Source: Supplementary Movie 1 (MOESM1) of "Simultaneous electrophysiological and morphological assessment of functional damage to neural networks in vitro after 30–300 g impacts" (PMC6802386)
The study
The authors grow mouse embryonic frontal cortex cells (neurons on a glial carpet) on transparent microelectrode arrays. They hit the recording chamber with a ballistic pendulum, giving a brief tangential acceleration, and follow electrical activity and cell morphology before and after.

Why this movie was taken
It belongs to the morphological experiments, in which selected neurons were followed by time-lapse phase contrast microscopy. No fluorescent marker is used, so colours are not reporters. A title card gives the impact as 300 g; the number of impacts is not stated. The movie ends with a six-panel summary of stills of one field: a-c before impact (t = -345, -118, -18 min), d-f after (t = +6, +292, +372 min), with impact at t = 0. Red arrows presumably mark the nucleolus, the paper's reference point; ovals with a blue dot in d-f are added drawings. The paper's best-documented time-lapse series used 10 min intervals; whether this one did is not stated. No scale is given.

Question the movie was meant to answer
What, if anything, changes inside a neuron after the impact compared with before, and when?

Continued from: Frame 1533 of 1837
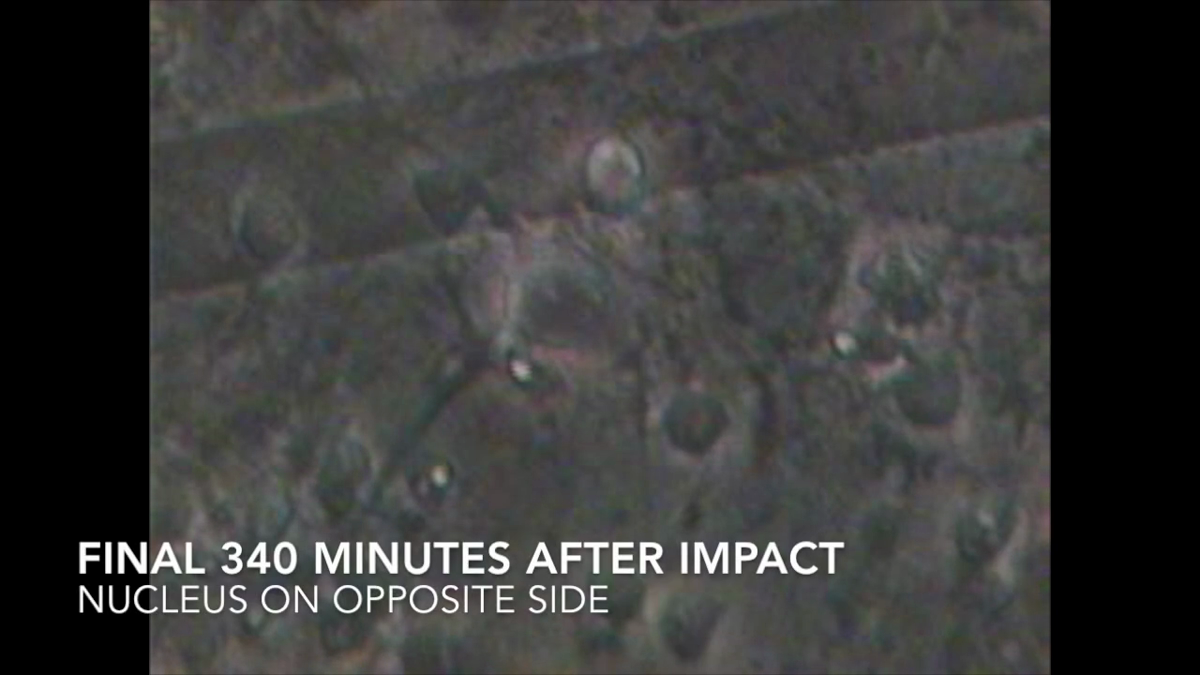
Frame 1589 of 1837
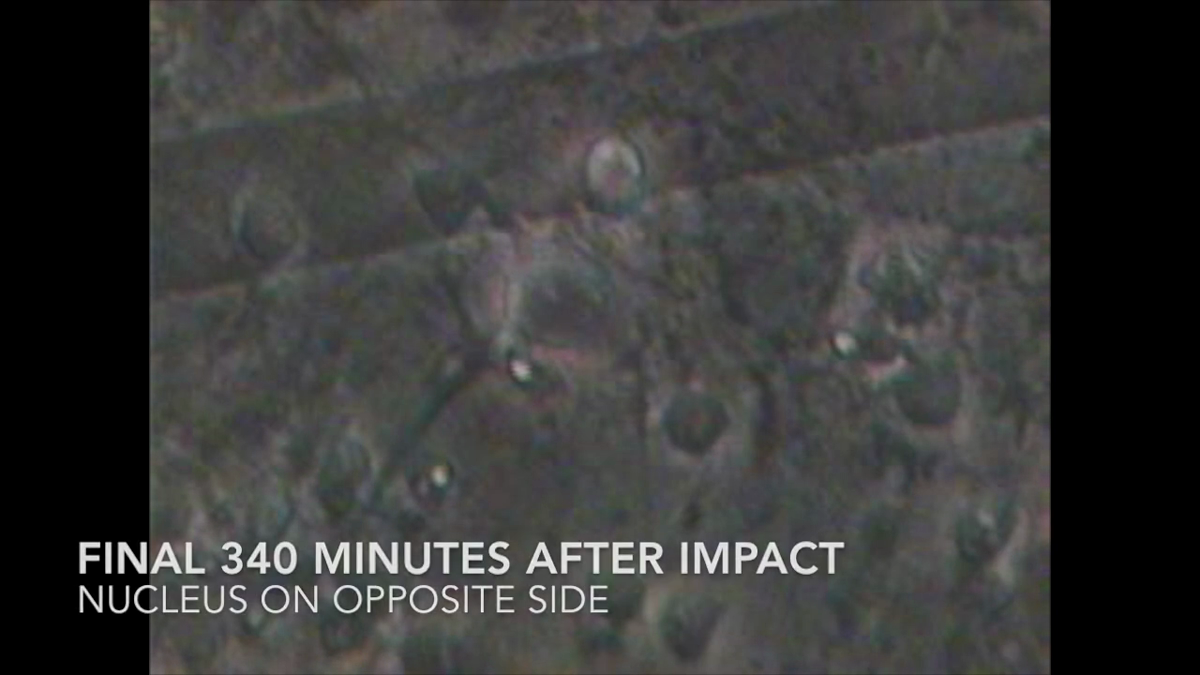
The culture shows no new behaviour here, because the movie holds the 340-minute still while its caption begins to fade. The central neuron's anchored soma, its nucleus and the granular angular cell are therefore the same single moment, and their sameness does not show that the nucleus has settled or that the neighbouring cell has stopped breaking down.

Across the post-impact series, the neuron's adhesions appear to hold for more than five hours. Its nucleolus keeps its place for about the first hour, then crosses the nucleus between roughly 80 and 240 minutes and stays on the side facing the band. This is a delayed, slow event inside an attached cell, probably driven by motors pulling on the envelope. With one neuron and no unstruck control here, it could still be ordinary nuclear rotation rather than a response to impact.

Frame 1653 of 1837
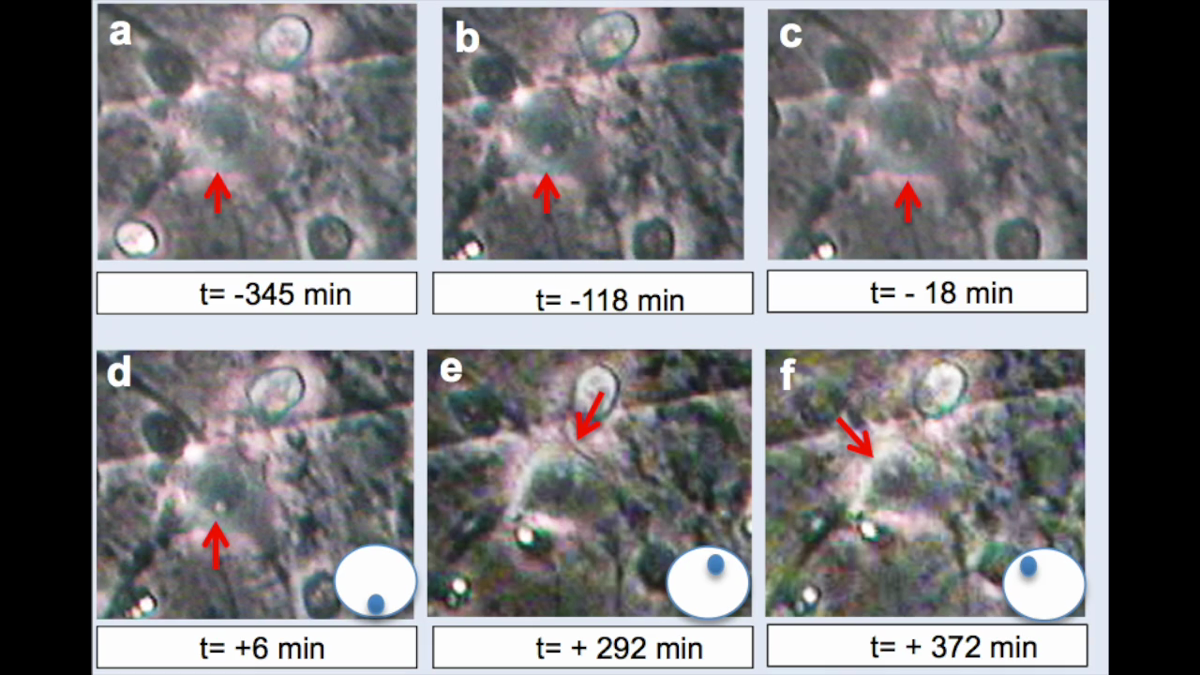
The summary stills support the turn of the central neuron's nucleus but unsettle its timing. In panels a-d the arrows mark the half of the nucleus away from the band, where a pale nucleolus is visible. In e the arrow points to the nucleus's band-facing side, and in f to a place farther round toward the flank away from the angular cell. The path seen in the time-lapse runs through both places in that order, so the arrows and my reading agree.

The times do not. Panel d, labelled +6, shows the same scene as the still captioned 18 minutes before impact: the small bead string is present, and no bright body rests against the soma. Panel c appears to repeat the 118-minutes-before still, and a is labelled -345 but captioned about 300. Panels e and f, labelled +292 and +372, match stills captioned 180 and 280. No single offset reconciles these, so the baseline holds fewer independent moments than it seems, and the delay and speed of the turn carry an error of up to about two hours. The dark nuclear region also becomes domed, so nuclear tilt remains an alternative to a flat turn.

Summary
A neuron's nucleus is held by tethers linking its envelope to actin and microtubules, and in other neurons kinesin-1 and dynein can move and turn it through Nesprin-2 (PMC11310688). Here the central neuron's nucleolus, a small phase-bright spot, marked the side of the nucleus away from the electrode band in every still captioned as before impact, and still did from 6 to 60 minutes after. The impact is not shown, but the soma stayed attached and no immediate swing was evident. The nucleolus then began to shift at about 80 to 100 minutes, passed near the middle of the nucleus at 140, entered the half facing the band by 180 and reached that side by 220, when the authors report a 180-degree turn. It moved on along that side by 240 and, as far as a faint spot can show, stayed in that half to 340.

Neighbours changed too. The angular cell rounded at 140 minutes, contracted through 180 and became an irregular, granular mass from 260 onward, while a small cell moved onto the band, the teardrop cell's body moved along its tail and the oval body reversibly changed shape.

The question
The movie answers it fairly well for this one neuron, except for cause. Its nucleolus held still in the sampled baseline and for about an hour after impact, so a large, lasting passive displacement is unlikely. It then travelled about two-thirds of a nuclear width along a curved path between roughly 80 and 220 minutes (frames 709 to 1113), much farther than nearly all other features in the field. If the path is a rotation, it amounts to about 160 degrees at near one degree per minute, which favours slow, active turning, though no motor is shown. Passing near the nucleus's middle means a tilted axis, an off-centre pivot or nucleolar movement within the nucleus is not excluded. Two cautions remain. The summary panels in frame 1653 carry times that conflict with the captions by up to about two hours, and panel d, labelled +6, matches a pre-impact still. The sparse baseline and lack of an unstruck control leave causation open.

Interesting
1. The angular cell contracts, then breaks up (frames 901 to 1473). This could be delayed death, and I am fairly confident of the breakdown but not of its link to impact: a bright, rounded cell near the neuron is replaced by small bright bodies by 118 minutes before impact, so cells may also be lost without impact. Propidium iodide and a caspase reporter in struck and sham cultures would test this.

2. The central neuron's nucleolus crosses near the middle of the nucleus instead of circling its rim, and fades as it goes. I am confident that it moves but not of the geometry: the nucleus may roll about a tilted axis, or the nucleolus may shift inside it, and softer focus contributes to the fading. Z-stacks with labelled fibrillarin and lamin plus a second chromatin landmark, with and without Nesprin-2, kinesin-1 or dynein disruption, would separate these.

3. The small cell straddling the band edge after impact lies on the band by 160 minutes and has a stalk across the edge at 260. I am moderately sure it migrates, perhaps as microglia or a glial precursor. Iba1 or Olig2 staining, and tracking in sham cultures, would show its identity and whether impact alters its motility.

